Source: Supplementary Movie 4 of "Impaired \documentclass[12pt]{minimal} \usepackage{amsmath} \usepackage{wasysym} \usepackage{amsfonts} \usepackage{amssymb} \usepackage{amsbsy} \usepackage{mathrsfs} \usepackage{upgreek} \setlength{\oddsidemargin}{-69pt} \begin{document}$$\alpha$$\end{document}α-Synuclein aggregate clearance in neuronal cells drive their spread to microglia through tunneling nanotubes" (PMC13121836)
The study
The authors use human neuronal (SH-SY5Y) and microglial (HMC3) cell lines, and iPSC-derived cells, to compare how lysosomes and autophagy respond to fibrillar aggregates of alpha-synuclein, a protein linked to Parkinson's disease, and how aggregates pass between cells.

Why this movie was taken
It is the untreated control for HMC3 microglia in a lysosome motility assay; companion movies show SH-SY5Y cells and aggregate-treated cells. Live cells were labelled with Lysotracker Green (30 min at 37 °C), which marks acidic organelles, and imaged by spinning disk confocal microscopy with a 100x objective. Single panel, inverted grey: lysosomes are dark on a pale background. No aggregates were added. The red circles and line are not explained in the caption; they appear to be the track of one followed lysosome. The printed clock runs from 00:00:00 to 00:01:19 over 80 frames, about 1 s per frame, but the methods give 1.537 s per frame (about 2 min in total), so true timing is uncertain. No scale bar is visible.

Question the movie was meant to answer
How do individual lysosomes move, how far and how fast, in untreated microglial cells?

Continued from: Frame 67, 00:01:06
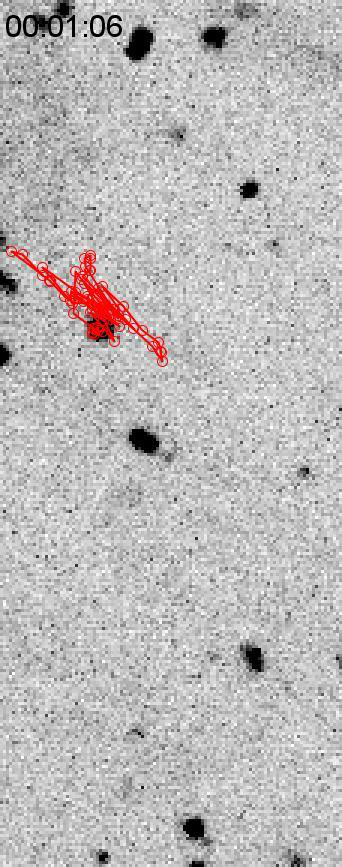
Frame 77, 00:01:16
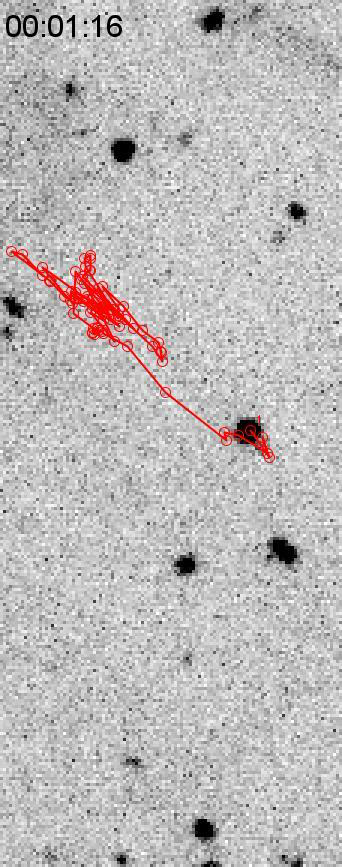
The lysosome now carrying the track breaks out of the short zone in which the track has shuttled for most of the movie. It starts slowly, then runs well beyond the previous furthest point by 00:01:10, with its largest step nearly three body widths. The run is roughly parallel to the old line but offset, so a neighbouring microtubule in the same bundle is likely. It then pauses, steps on by 00:01:13 and shuffles back and forth, as if opposing motors were again balanced. It stays isolated, so tracking within this interval is secure. If the track changed organelles during the earlier overlap, however, this would be the neighbour's first long run rather than an escape by the original lysosome.

The large inward-moving lysosome reverses after 00:01:07 and runs the same way with a faint companion nearby, while the slower lysosome behind it accelerates in the opposite direction and passes without merging. Bidirectional traffic fits motor choice by each organelle rather than cell drift.

The two-lobed top lysosome runs, then stalls and rounds up. A lower lysosome barely moves throughout.

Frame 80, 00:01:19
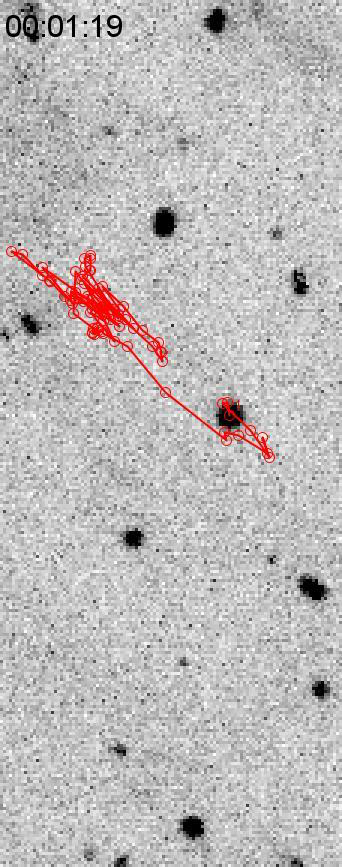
The followed lysosome does not keep its new heading: it reverses by about one and a half body widths at 00:01:17, pauses, then steps partway forward by 00:01:19. Motors of both directions are therefore probably still attached after its run. Its full track combines long confinement to one short stretch with a single long run: a path of about 60 body widths for a net displacement of between eight and nine. The possible swap near 00:01:00 is unresolved and true speed uncertain.

Around it, a large upper lysosome runs toward it in uneven steps. Below, two neighbours run apart; one stops after two frames, while the elongated one slows. A side lobe on the elongated lysosome proves to be a faint spot that stays exactly in place as it leaves, favouring a small stationary neighbour over a carried tubule, though fission cannot be excluded. Near the right side, another lysosome turns toward a faint, fixed spot, becomes two-lobed, then runs off. Untreated microglial lysosomes thus remain intermittently and individually mobile to the end.

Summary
HMC3 lysosomes are acidified by V-ATPase, which traps Lysotracker inside them. In cells generally, kinesin and dynein carry them both ways along microtubules, with pauses when motors balance, detach or yield to tethers. Vesicles carrying only purified dynein and kinesin already show runs, pauses and reversals (PMC10662051). This untreated cell shows matching behaviour: a dispersed pool of acidic organelles alternates runs, pauses and reversals, each on its own schedule. Neighbours going opposite ways, while others hold their place, rule out drift as the main cause.

From 00:00 to about 01:06, the followed lysosome mostly shuttles along one line, with a side excursion from about 00:36 to 00:43. Near 01:00 it overlaps a neighbour, and the track may pass to that organelle. The tracked lysosome then breaks out, runs beyond the old range by 01:10 and partly reverses by 01:19. Other lysosomes converge below midfield by 00:21, disperse by 00:24, and regroup and scatter again around 00:33–00:36. Contacts repeatedly come apart, including a pair that turned together before splitting by 00:47. No lasting fusion was seen. A few organelles barely moved. Motors and microtubules were not labelled, so their roles are inferred.

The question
Partly answered. Untreated microglial lysosomes move intermittently and in both directions, and differ widely: some cover two or more body widths between frames, while others hardly shift. The followed lysosome shuttled within a stretch about five body widths long until 00:43 and about seven by 00:53. The tracked organelle then made a run of about six (01:06–01:11), with a largest step of nearly three between frames. About half of all steps were shorter than half a body width. The track ended between eight and nine body widths from its start (01:19), after a total path of about 60.

Absolute distance and speed cannot be given without a scale bar, and frame timing is uncertain. Only one lysosome is tracked, and if the track changed organelles near 01:00, confinement and long run belong to two different lysosomes. One cell cannot represent the population or show any aggregate effect.

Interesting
First, different lysosomes seem to reuse the same lines. By 00:43 and again by 01:05, another organelle reaches the field edge along the followed one's line, which may mark a stable microtubule bundle. In COS cells, kinesin-1 prefers stable, modified microtubules (PMC2749942). Moderately sure for 00:43; less for 01:05, where the departing organelle could be the followed one itself. Label tubulin and acetylated tubulin live or by fixing after imaging, and overlay the tracks.

Second, contacts are frequent but reversible, even in two pairs that turned together (00:36–00:38 and 00:40–00:46). They could be temporary tethers or kiss-and-run exchange, in which small pores between late endocytic organelles open and reseal (PMC8186482). I am sure they separate, unsure that anything passes. Load two dextran colours into separate lysosomes and watch for mixing, with and without HOPS depletion.

Third, nearly immobile lysosomes sit beside mobile ones: one near the top and one in the lower part of the cell stay within about one and a half body widths throughout. Neither steps more than about half a body width between frames. They may be tethered to ER, which slows endolysosomes in other cells (PMC8316374), or to actin, or lack active motors. Sure they stay put; cause unknown. Image ER and LAMP1 together, perturb actin, and measure pH ratiometrically.

